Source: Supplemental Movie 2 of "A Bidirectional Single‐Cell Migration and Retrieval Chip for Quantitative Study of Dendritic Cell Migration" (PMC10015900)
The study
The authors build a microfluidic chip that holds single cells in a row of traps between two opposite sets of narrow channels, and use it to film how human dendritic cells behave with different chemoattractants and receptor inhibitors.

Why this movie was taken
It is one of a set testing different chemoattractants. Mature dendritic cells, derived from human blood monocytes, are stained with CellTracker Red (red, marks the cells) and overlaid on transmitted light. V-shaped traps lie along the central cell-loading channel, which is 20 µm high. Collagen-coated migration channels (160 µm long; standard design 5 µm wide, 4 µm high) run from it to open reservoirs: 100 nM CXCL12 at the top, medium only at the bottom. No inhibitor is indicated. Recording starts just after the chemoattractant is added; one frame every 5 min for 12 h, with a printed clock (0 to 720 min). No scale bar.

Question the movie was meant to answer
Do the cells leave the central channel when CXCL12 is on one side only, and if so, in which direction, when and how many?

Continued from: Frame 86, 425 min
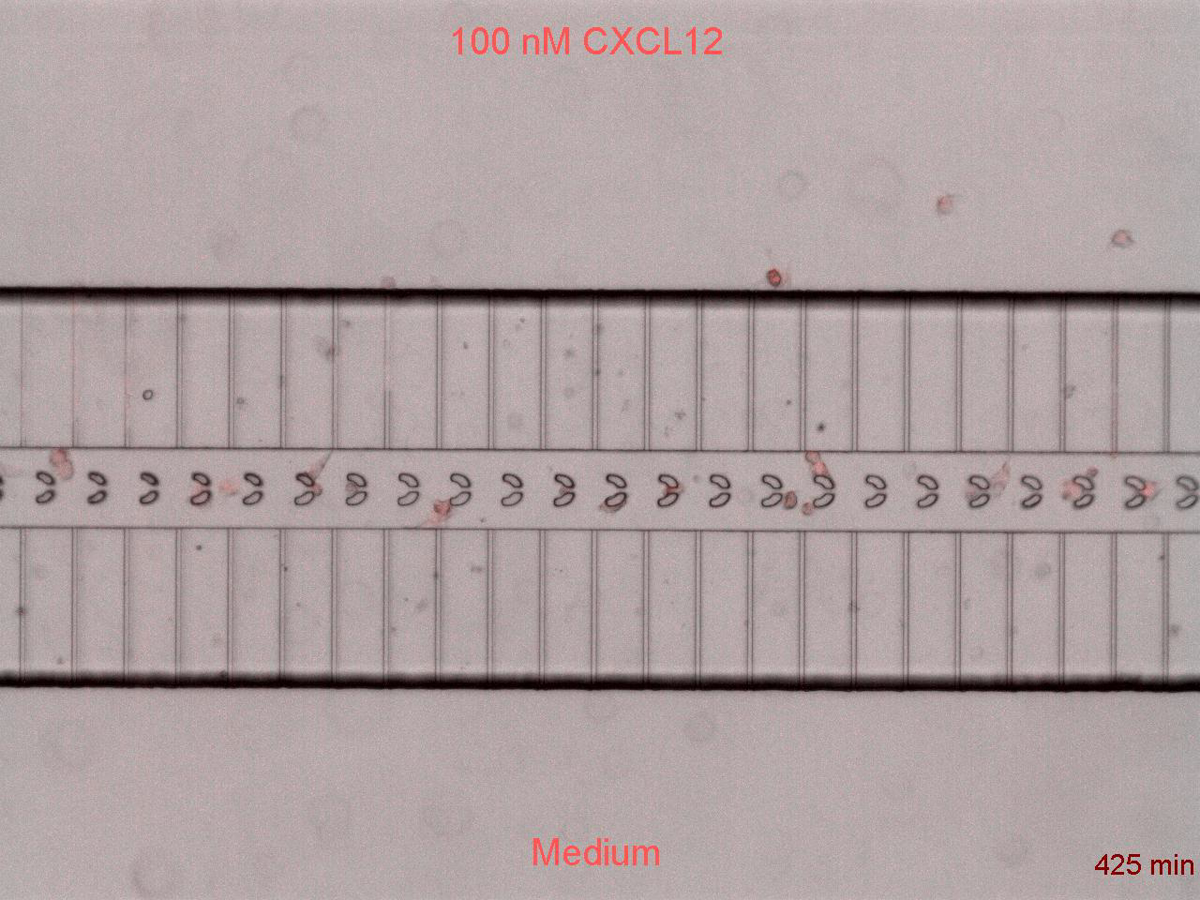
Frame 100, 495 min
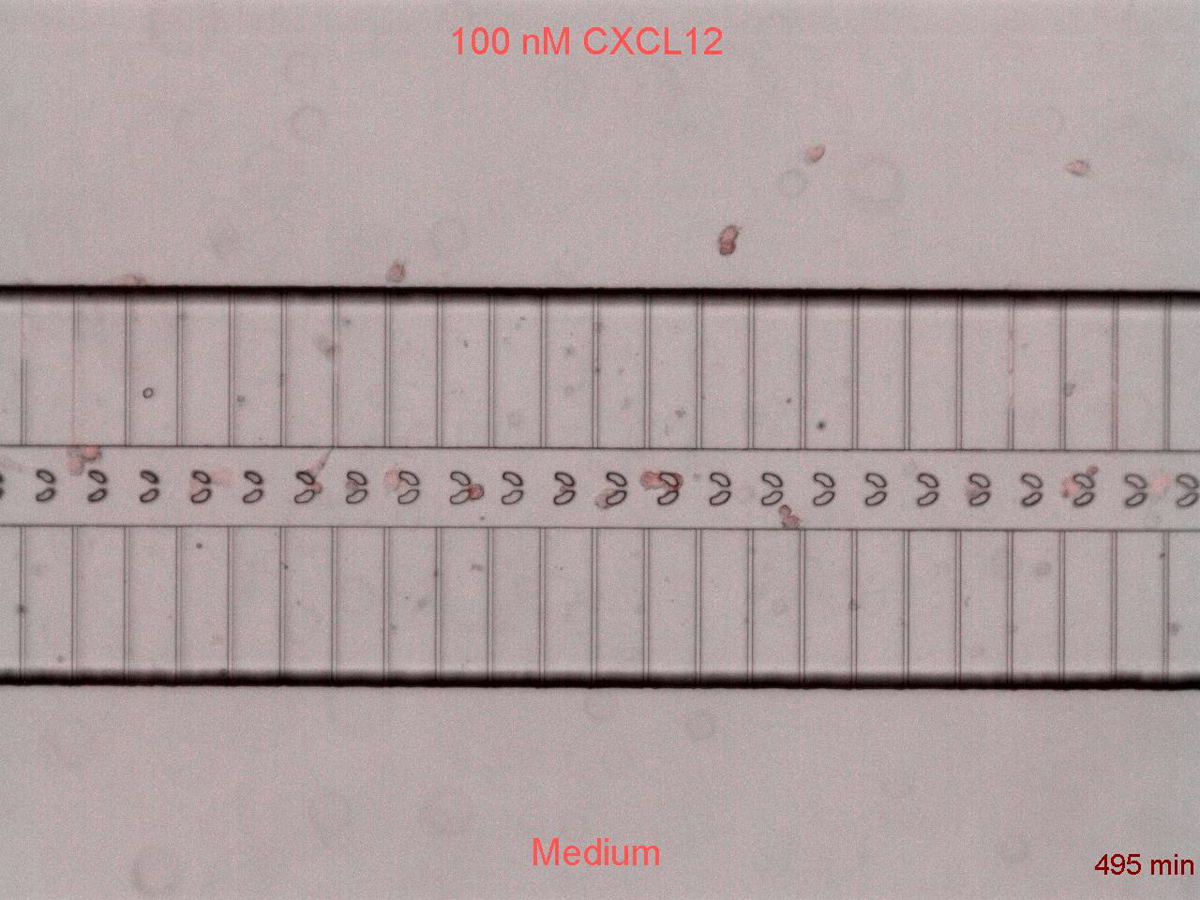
Dendritic cells keep leaving toward CXCL12 while one travels the other way. The upstream cell that re-entered its channel moves back through it at about 1 µm/min and by 495 min its leading part reaches the central channel, beside two cells waiting at that entrance. In the adjacent channel a cell passes in the usual direction, crossing in about 90 min, and spreads at its mouth from about 470 min. A fainter cell nears the mouth of the channel at the field's upstream edge. The midfield cell that was faint at its mouth at 425 min rounds up in the reservoir by about 450 min.

Downstream, a cell presses on an entrance from about 435 to 460 min, then threads that channel as a streak by 495 min. If this is the cell that withdrew earlier, the retreat was a pause rather than a lost response. One cell twice flattens against the medium-side wall, then returns to a trap, while a pair leaves the CXCL12-side wall and joins a trapped cell upstream. Medium-side channels stay empty.

In the reservoir, the bright midfield cell moves off roughly 45 µm between 435 and 450 min, and at 445 min it and its companion are clearly two cells. Another cell approaches the mouths, then turns away at about 10 µm/min, again suggesting motility without a stable directional cue.

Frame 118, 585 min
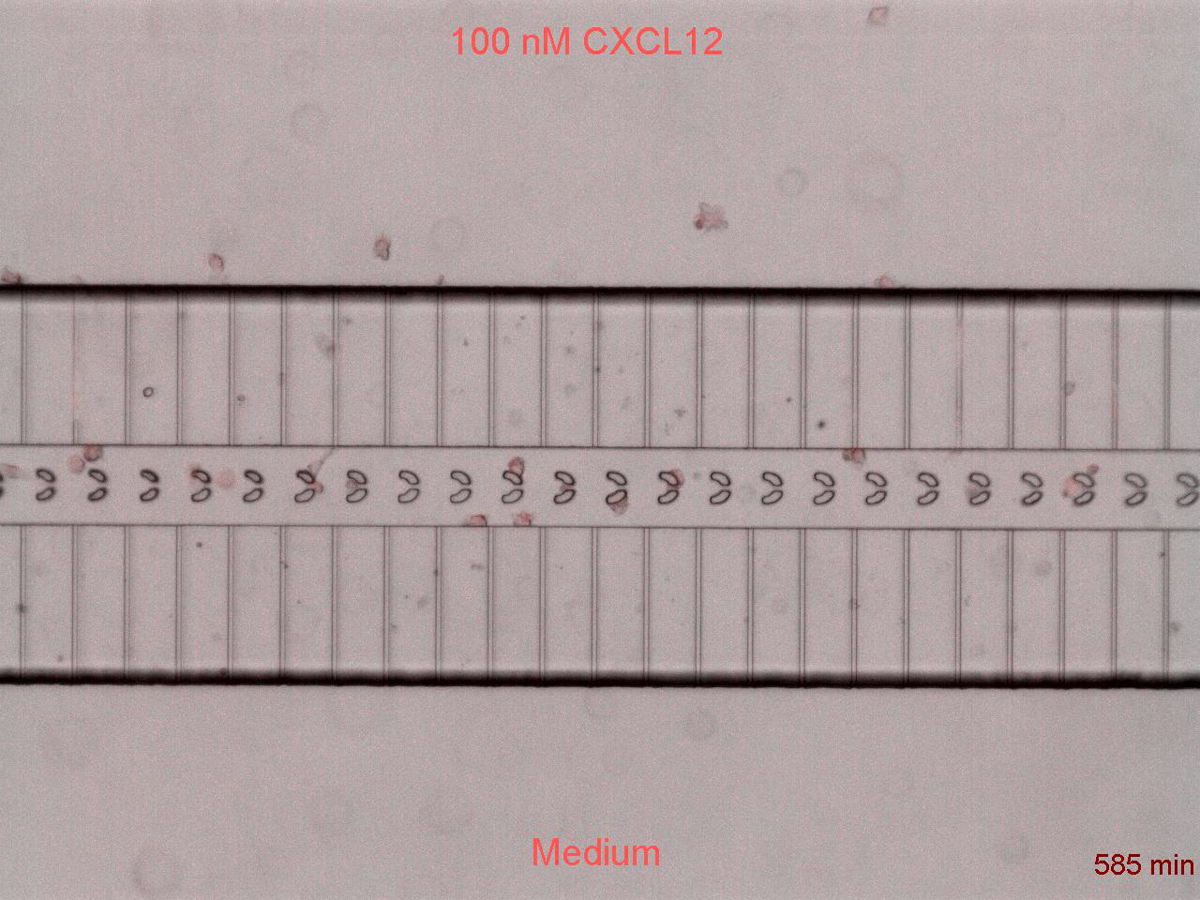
Dendritic cells now cross the CXCL12-side channels in both directions. Upstream, the returning cell puts its body back into the central channel by about 500–515 min and stays there beside two neighbours, still reaching into its channel; from about 565 min a cell, most likely the same one, climbs toward CXCL12 again. Downstream, the streaked channel clears as a cell appears at its mouth by 530 min. That cell shifts along the reservoir wall to the next mouth upstream by about 550 min, sinks into it, and by 585 min lies as a streak in that channel's outer half, a second re-entry. Once outside, cells therefore seem to treat these entrances as ordinary gaps to explore.

Other exits hold. The cell spread at its mouth at 495 min moves along the wall by 585 min, and the channel at the upstream edge of the field releases another cell by about 510–515 min. The bright midfield cell and its companion return together to the mouths by 540–555 min, then move away as a ruffled cluster.

In the central channel, a pair crosses from the medium-side wall and presses on a CXCL12-side entrance by 585 min, while two other cells reach the medium-side wall. Medium-side channels remain empty: cells visit both walls, but only CXCL12-side channels are entered.

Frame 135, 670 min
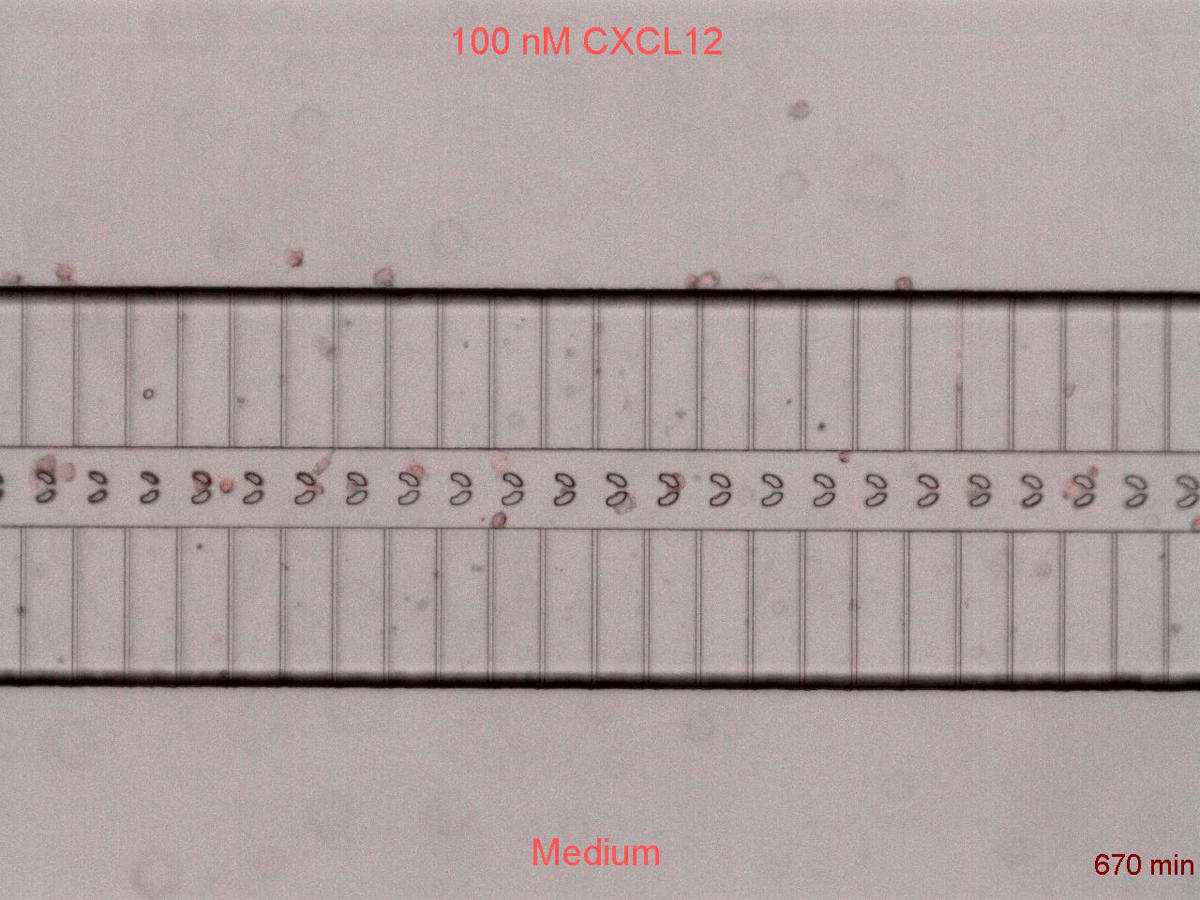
The dendritic cells still deliver exits toward CXCL12. Of the pair pressing on an entrance at 585 min, one squeezes in between about 595 and 620 min, crosses at several micrometres per minute and rounds up in the reservoir by 660 min. Its partner stays as a small rounded cell beside the same entrance, so two cells touching at one door can have different fates. Upstream, the cell climbing its channel again reaches the mouth by about 640 min and is rounded outside by 655 min. If it is the one that came back, its polarity reversed twice without a lasting loss of response.

The downstream cell that re-entered from the reservoir advances no farther than about the middle of its channel, lingers there as a long streak from about 590 to 645 min, then shifts back toward CXCL12. Turning around inside a channel may mean that it still senses the gradient there.

Most escaped cells now lie along the reservoir edge. The ruffled pair stays near it from 595 min, while another cell wanders beyond the field and back. Wall contact probably holds cells there; a CXCL12 cue pulling them outward is not apparent. In the central channel, midfield cells swap walls within 15–30 min. Medium-side channels remain empty of labelled cells.

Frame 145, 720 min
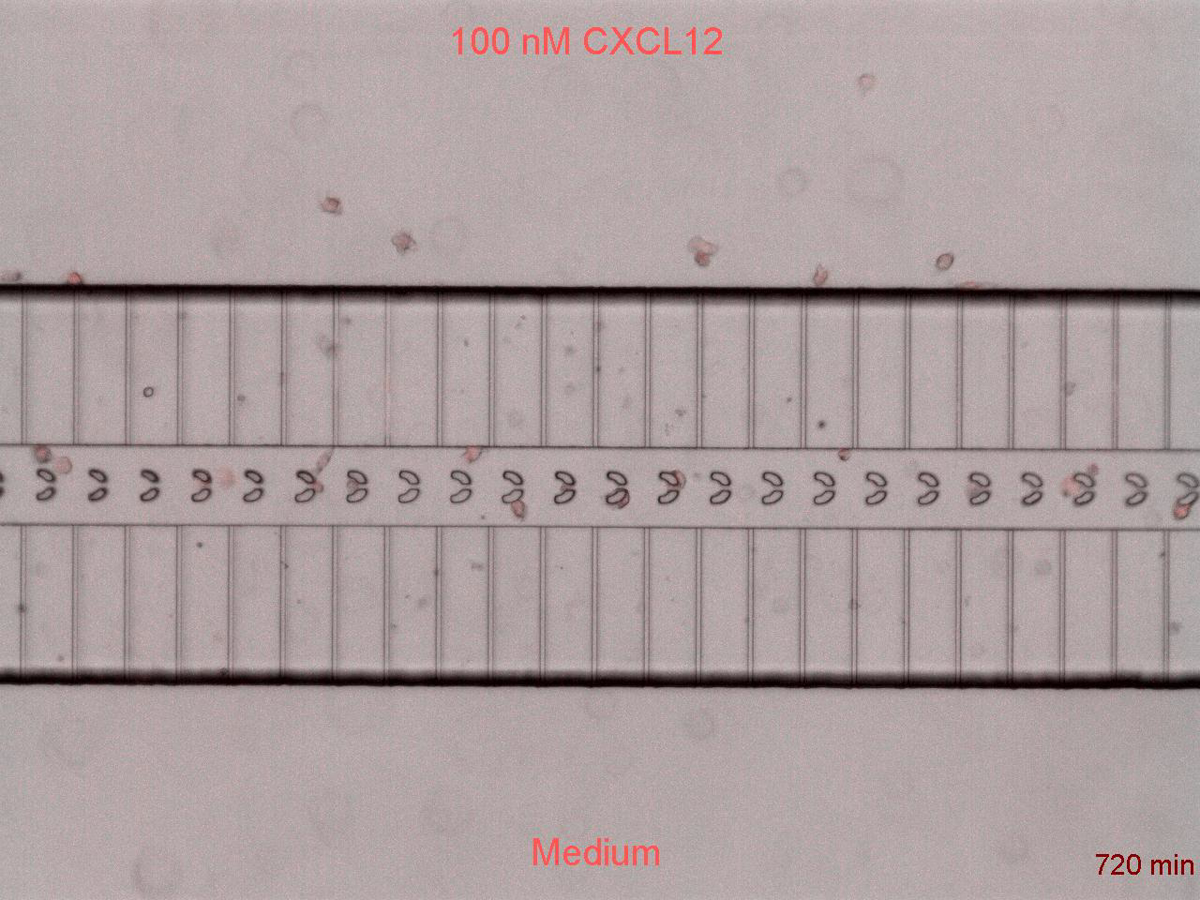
The dendritic cells end the 12 h still leaving only toward CXCL12. One cell flattens on a midfield entrance from about 680 min, its label drains away there by 710 min, and a streak lies in that channel at the end, so it has entered. Downstream, the cell that had re-entered from the reservoir completes its turn: its streak clears and label appears at the mouth it came in by between about 700 and 720 min. A broken streak in another downstream channel has not moved since about 335 min, so it is more likely a stuck or dead cell, or its remnants. One trapped cell has kept a thin process anchored at a CXCL12-side entrance since about 215 min without its body following.

Several escaped cells now leave the reservoir edge, and the far wanderer moves inward and out again, so wall contact holds cells less than I proposed. In the central channel, one cell crosses to the medium-side wall and returns within 40 min.

About ten labelled bodies occupy the CXCL12 reservoir, two of them probably the wanderers from beyond the filmed row, and none the medium side. Undirected motility alone should use both exits, so this favours chemotaxis, probably through CXCR4, though the two re-entries show that the bias is not strict and only inhibition could test the receptor.

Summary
Mature dendritic cells probably sense CXCL12 through CXCR4, which can bias actin assembly toward the source. To exit they must also adhere, polarise, find an entrance and squeeze the nucleus through. At 0 min they sit mostly rounded in or near the traps. By 135 min many have spread and crawl in both directions along the central channel, touching both walls; one has already sent a lasting process to a CXCL12-side entrance. Cells enter CXCL12-side channels from about 230 min. The first two round up outside by 335–345 min, and others follow singly at about 365, 430–450, 480, 510, 530 and 655 min, crossing at roughly 1–3 µm/min or somewhat faster. Two wanderers, first seen at 250 and 340 min, come into the CXCL12 reservoir from beyond the filmed row. Passage is reversible: one cell withdraws from a channel, one crosses back to the central channel, and one re-enters from the reservoir and turns round inside. A cell then climbs the first of these channels again, and the second comes back out. Many cells remain in the central channel at the end, still changing shape and swapping walls.

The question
Yes, the cells leave, and all visible exits are toward CXCL12. The 0 and 135 min frames show no exits; at 370 min streaks and escaped cells lie only on the CXCL12 side; at 495 and 720 min they accumulate there. About ten labelled bodies are outside at the end: eight fit exits from filmed channels, one of them faint and less certain, and two are the wanderers. None is in the medium channels or reservoir. Exits begin at about 5.5 h. Number remains slightly uncertain because cells touch and re-enter. Chemotaxis is the best explanation. In companion movies, cells facing C5a leave once on each side, so medium-side channels can be crossed, and with CCL21 placed on the opposite side the visible exits follow it; a flow or channel fault in this particular chip is still not excluded.

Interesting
1. Cells crawl by about 2 h, yet the first traceable exits come at about 5.5 h. In the companion CCL19 movie at least six cells are outside by 195 min, so the chip alone does not impose this delay. Slow CXCR4 upregulation, a weaker response or donor differences could explain it; the cause is not shown. CXCR4 measurements over time and both chemokines on one donor's cells would separate these.

2. Commitment is reversible: one exited cell crawls back through its channel between about 375 and 515 min, and another re-enters a neighbouring channel at about 555–575 min. Receptor desensitisation, a flattened gradient or simple exploration of gaps could cause this. The return trips are clear, but whether the cell that later leaves upstream is the same one is less sure, because three cells touch there. Individually coloured cells with a gradient tracer would test it.

3. Escaped cells wander, turn and sometimes pair instead of moving steadily outward. A shallow gradient, receptor saturation or CXCR4 desensitisation could explain this. The wandering is clear, but pairing may be chance. Tracking cells at several CXCL12 doses, and comparing contact times with simulated random walks, would help.

